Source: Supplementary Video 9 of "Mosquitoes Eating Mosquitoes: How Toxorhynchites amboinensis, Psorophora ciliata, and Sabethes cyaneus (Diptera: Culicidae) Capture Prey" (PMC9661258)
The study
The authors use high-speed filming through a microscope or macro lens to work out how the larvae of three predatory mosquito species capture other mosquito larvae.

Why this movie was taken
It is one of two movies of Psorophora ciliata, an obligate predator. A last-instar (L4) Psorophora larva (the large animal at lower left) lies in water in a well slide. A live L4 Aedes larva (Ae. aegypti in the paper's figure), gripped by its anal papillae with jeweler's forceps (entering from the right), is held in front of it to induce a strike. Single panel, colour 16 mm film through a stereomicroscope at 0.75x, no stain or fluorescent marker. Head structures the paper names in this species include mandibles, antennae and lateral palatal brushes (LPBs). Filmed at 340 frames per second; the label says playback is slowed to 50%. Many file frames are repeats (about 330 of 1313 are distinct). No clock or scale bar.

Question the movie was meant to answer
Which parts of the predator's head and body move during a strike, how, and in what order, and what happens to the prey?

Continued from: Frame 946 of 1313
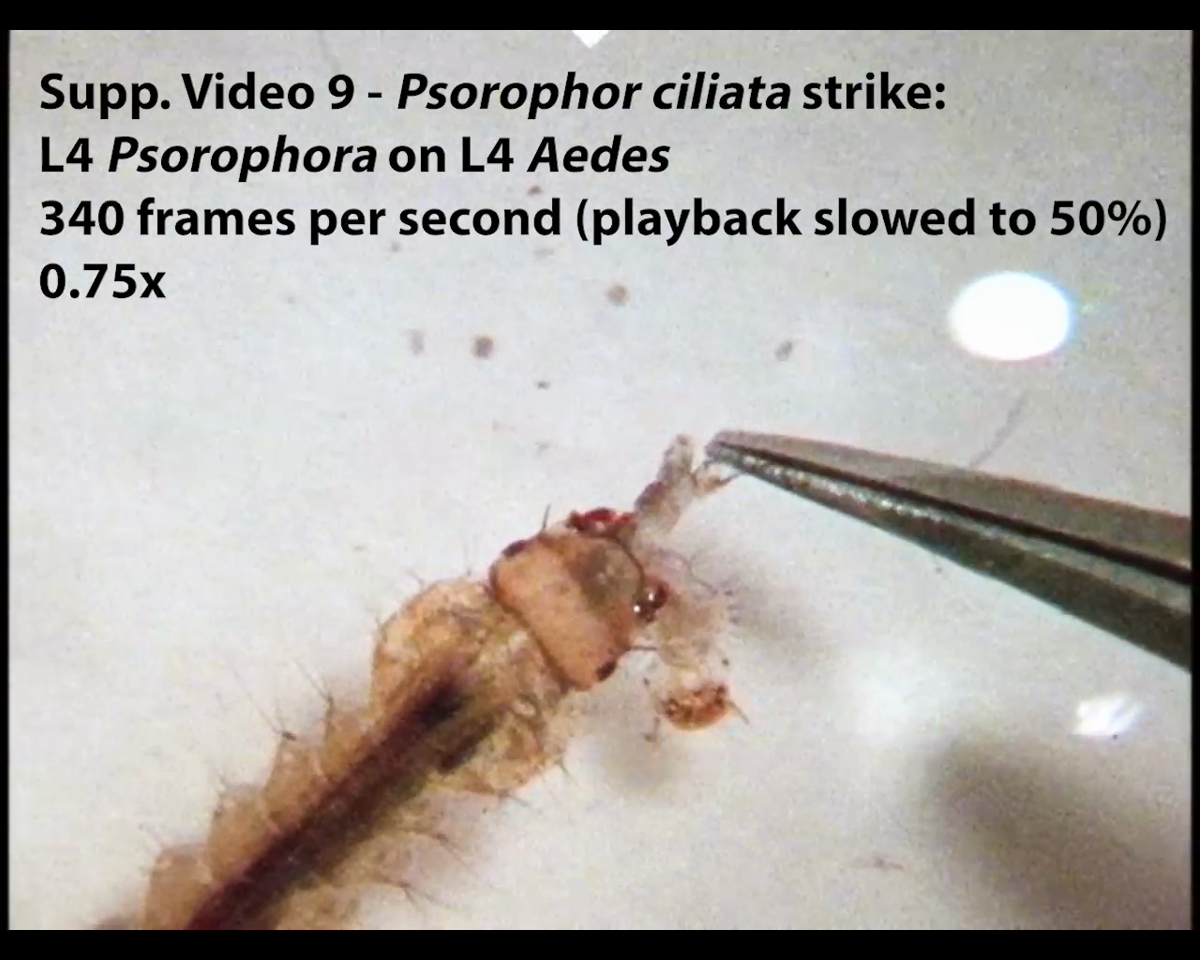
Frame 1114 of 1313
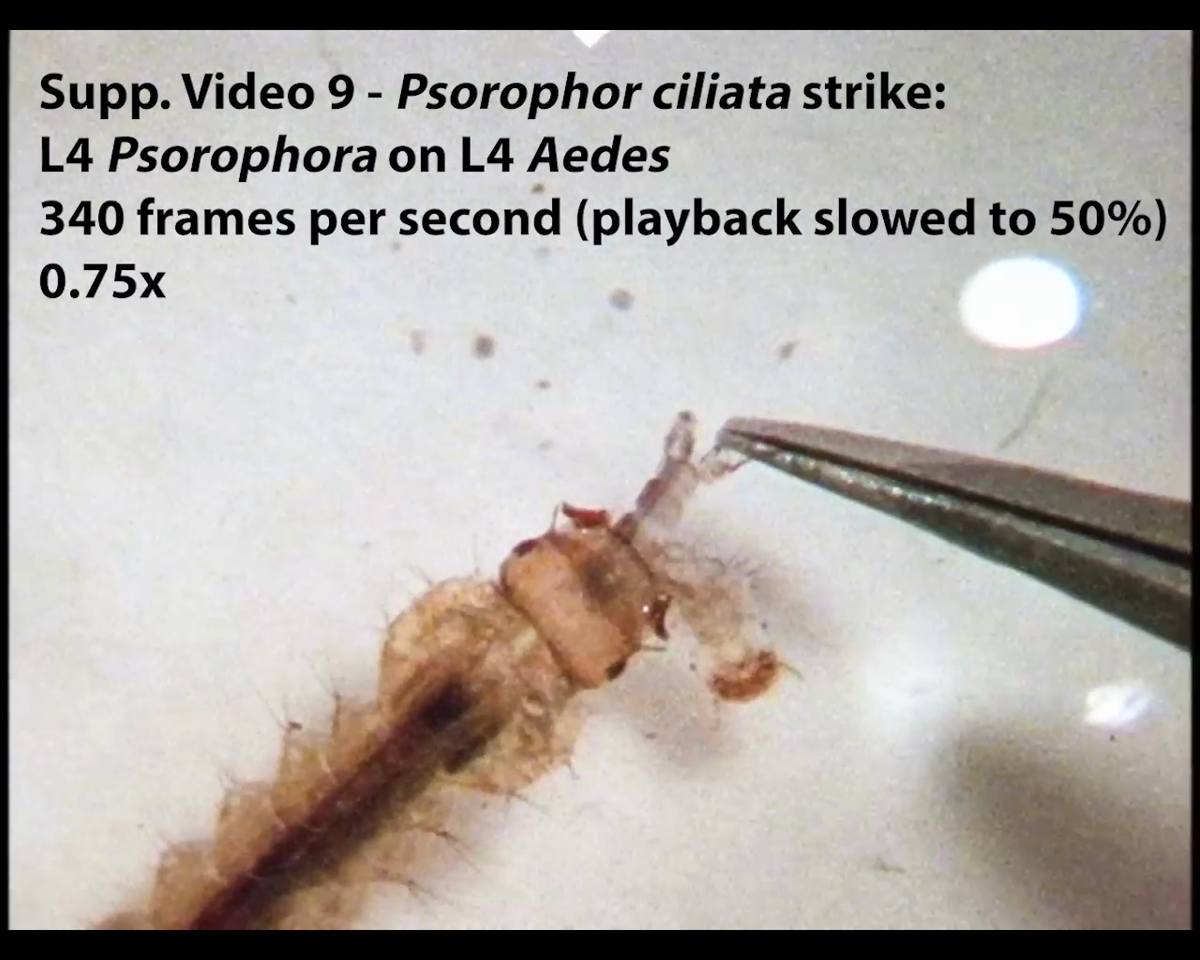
The *Psorophora* larva reopens its brushes around the held prey, starting a second handling cycle. Over roughly 120 ms (if the distinct frames are evenly spread), both brushes open together in the first sixth: the far LPB lifts off the prey's rear abdomen while the near one unrolls from a compact loop into a point at its corner. Both then stay open. Two openings about 250 ms apart suggest repeated muscle-driven strokes, perhaps to shift the prey or let the hidden jaws renew their bite. The neck stays shut, so no lunge is involved.

The *Aedes* front half first finishes its slow swing, then reverses some 35 ms after the brushes have opened, moving away from the predator's head quickly at first and then more slowly. Release of brush pressure could let the bent trunk spring back, but the delay leaves room for a shift in the jaw grip or prey flexion. One smooth reversal is not lashing. More rear abdomen shows again below the siphon as the far brush clears it and the forceps rise, so the earlier shortening was not lasting ingestion. The trunk still meets the predator's mouth, so the mid-body grip, probably mandibular, persists without the brushes closed.

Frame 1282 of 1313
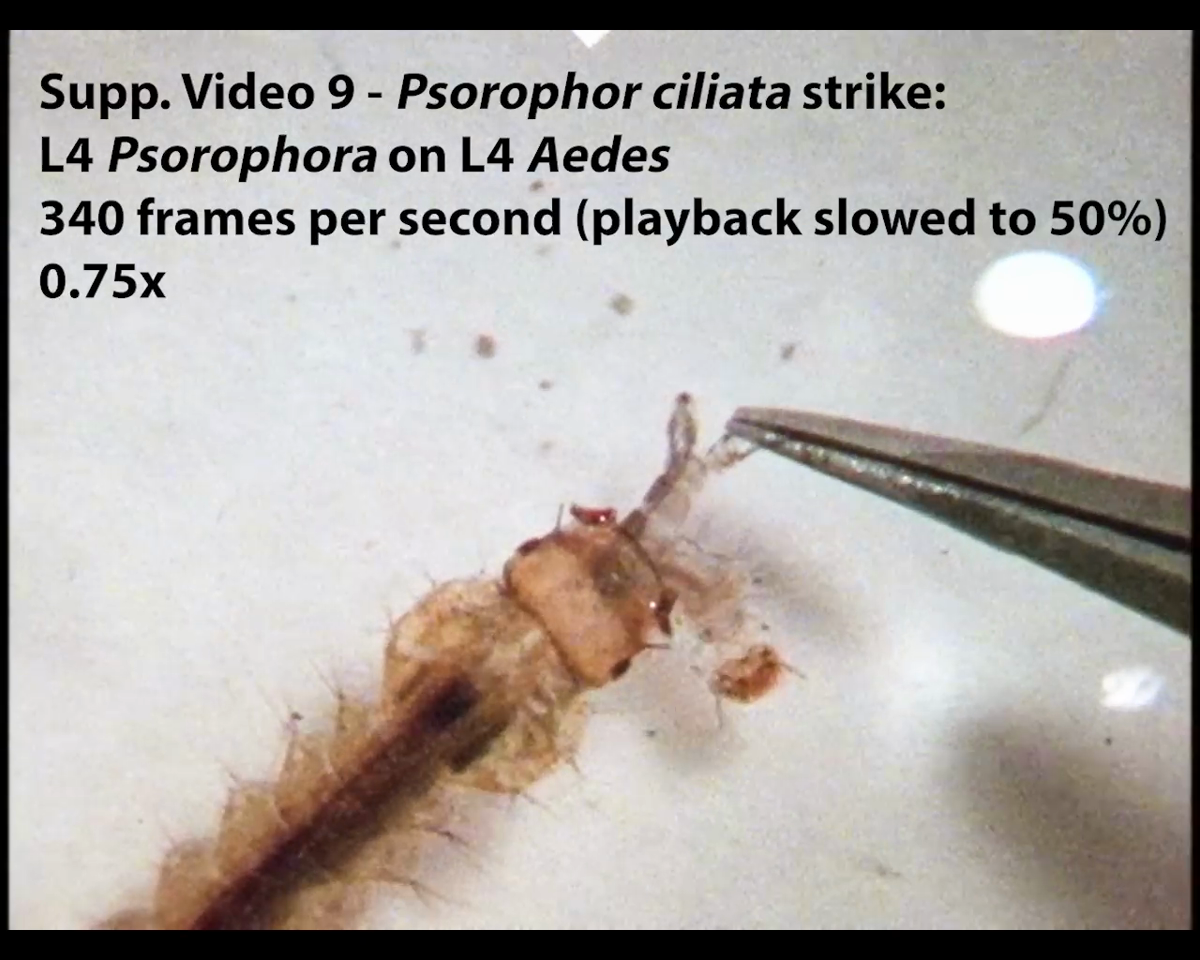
The *Psorophora* larva holds its prey with its brushes open, and the second closing stroke has not come. Over roughly 120 ms (if the distinct frames are evenly spread), both LPBs stay spread at the head corners with only slight changes in angle. This opening has now outlasted the first, so brush handling does not follow a fixed rhythm; touch or prey resistance may set its timing. The neck stays shut.

The forceps rise slowly, lifting the *Aedes* siphon and stretching the rear abdomen, yet the bend of the trunk stays at the mouth and the predator's head shifts only slightly. Holding against this pull with the brushes open supports a mandibular grip, although the jaws remain hidden.

The prey's front half first drifts farther outward, then swings back to about where it began, its head rolling. Leverage from the forceps, elastic rebound or weak flexion could drive this; there is no clear escape lash. Without a steady inward advance, ingestion remains unproven, and so does piercing.

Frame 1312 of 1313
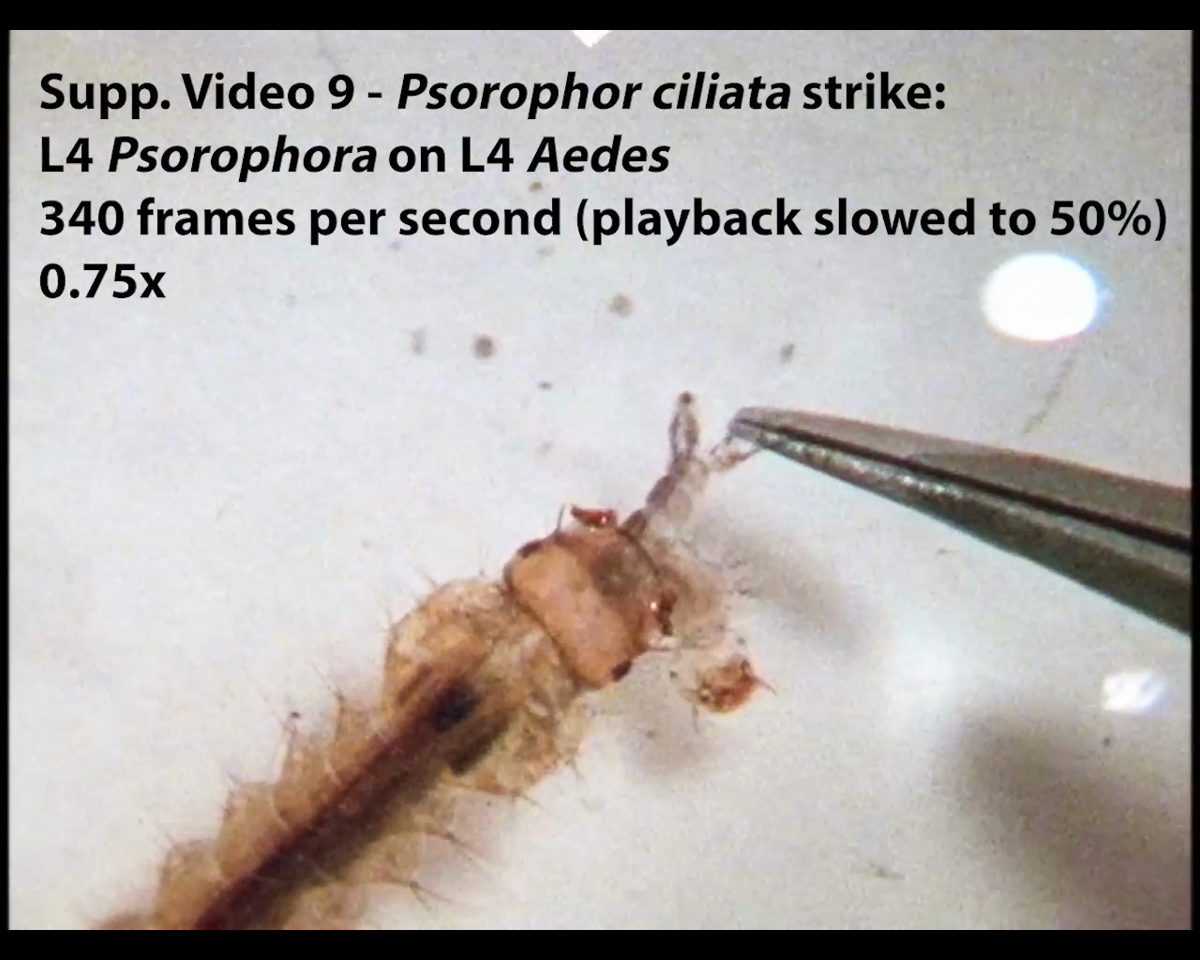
The *Psorophora* larva ends the movie still holding its prey. Over the last roughly 22 ms (if the distinct frames are evenly spread), its head stays seated, its neck shut and both LPBs open, with no clear closing stroke. The *Aedes* siphon and forceps barely move, while the prey's front half swings slightly inward toward the side of the predator's head and its thorax and head seem to roll. The bent trunk is probably pivoting about a mandibular grip, or flexing weakly; a shift this small is neither a lash nor evidence of swallowing.

The movie supports an order: the brushes begin to open, the neck shoots the head forward, the brushes fold over the prey as the head starts to draw back, then the neck shortens fully and closes. Slower brush strokes follow with the neck shut, so handling is separable from lunging. Haemolymph pressure remains the likely launch mechanism, but its source is unseen, as are mandible closure and piercing. The prey is caught at mid-body, without a clear escape lash.

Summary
Times assume the distinct frames are evenly spread at 340 per second. The *Psorophora* larva strikes by opening its mouthparts and throwing its hard head forward on an unfolding neck. For about 145 ms (frames 1–196) it holds still while the forceps carry the *Aedes* larva slowly past its head. At about 145 ms (frame 199) its lateral palatal brushes (LPBs), folded as bars at the front corners, begin to open, and over the next 9 ms or so the neck extends by more than half a head length. Haemolymph pressure probably drives this, but its source is unseen. By about 180 ms (frame 244) the brushes are folding over the prey with most of the neck still out. The neck then shortens, mainly between about 195 and 230 ms, and is closed by about 235 ms (frame 319), largely because the thorax advances to the head. The predator holds the bent prey at mid-body to the end, about 965 ms. From about 435–460 ms its brushes reopen, close and reopen with the neck shut.

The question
The movie answers the question partly. The order of external movements is clear. Brush opening starts about 3 ms before launch and continues as the neck extends. The brushes start to fold while the neck is fully out, the head and thorax then draw back, and most neck shortening follows brush closure. Holding and brush handling follow to frame 1312. The prey is shoved at impact, caught at mid-body and folded toward the mouth without a clear escape lash. How the parts are powered is not shown: neither the thorax nor the visible abdomen narrows at launch, and mandible closure, piercing and swallowing stay hidden. The mandibular grip is an inference, supported by the bend staying at the mouth when the brushes are open and by a dark mass that shows through the front of the head from capture onward. The brush identity rests on position, fine filaments and the same opening bars in the companion strike (Supplementary Video 10).

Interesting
The brushes cycle while the neck stays shut (frames 592–1312), with openings about 250 ms apart and a second opening that outlasts the first. In the companion strike, where the prey is caught near its head, the brushes stay folded over it to the end of that film. Brush control can therefore be separated from lunging, and reopening is not a fixed sequel to capture; it may re-grip prey held at a poor place. I am confident of the movement, less of its purpose. Filming from below with muscle recordings, or with brushes trimmed, would test it.

The neck shoots out in about 9 ms, stays out for another 10–15 ms, then shortens in steps over tens of milliseconds as the thorax advances. This suggests rapid pressure release opposed by slower retractor muscles, with tethered prey anchoring the head. I am moderately sure of the mechanism. Pressure measurements, and strikes on untethered prey, would test it.

The predator waits while prey drifts close, apparently across a folded brush, and no prey lash precedes launch. Slow contact may suffice after a delay, or a threshold may need to be crossed. I am unsure from one strike. Repeated trials with controlled prey distance, speed and vibration, before and after removing head bristles or antennae, could separate these.

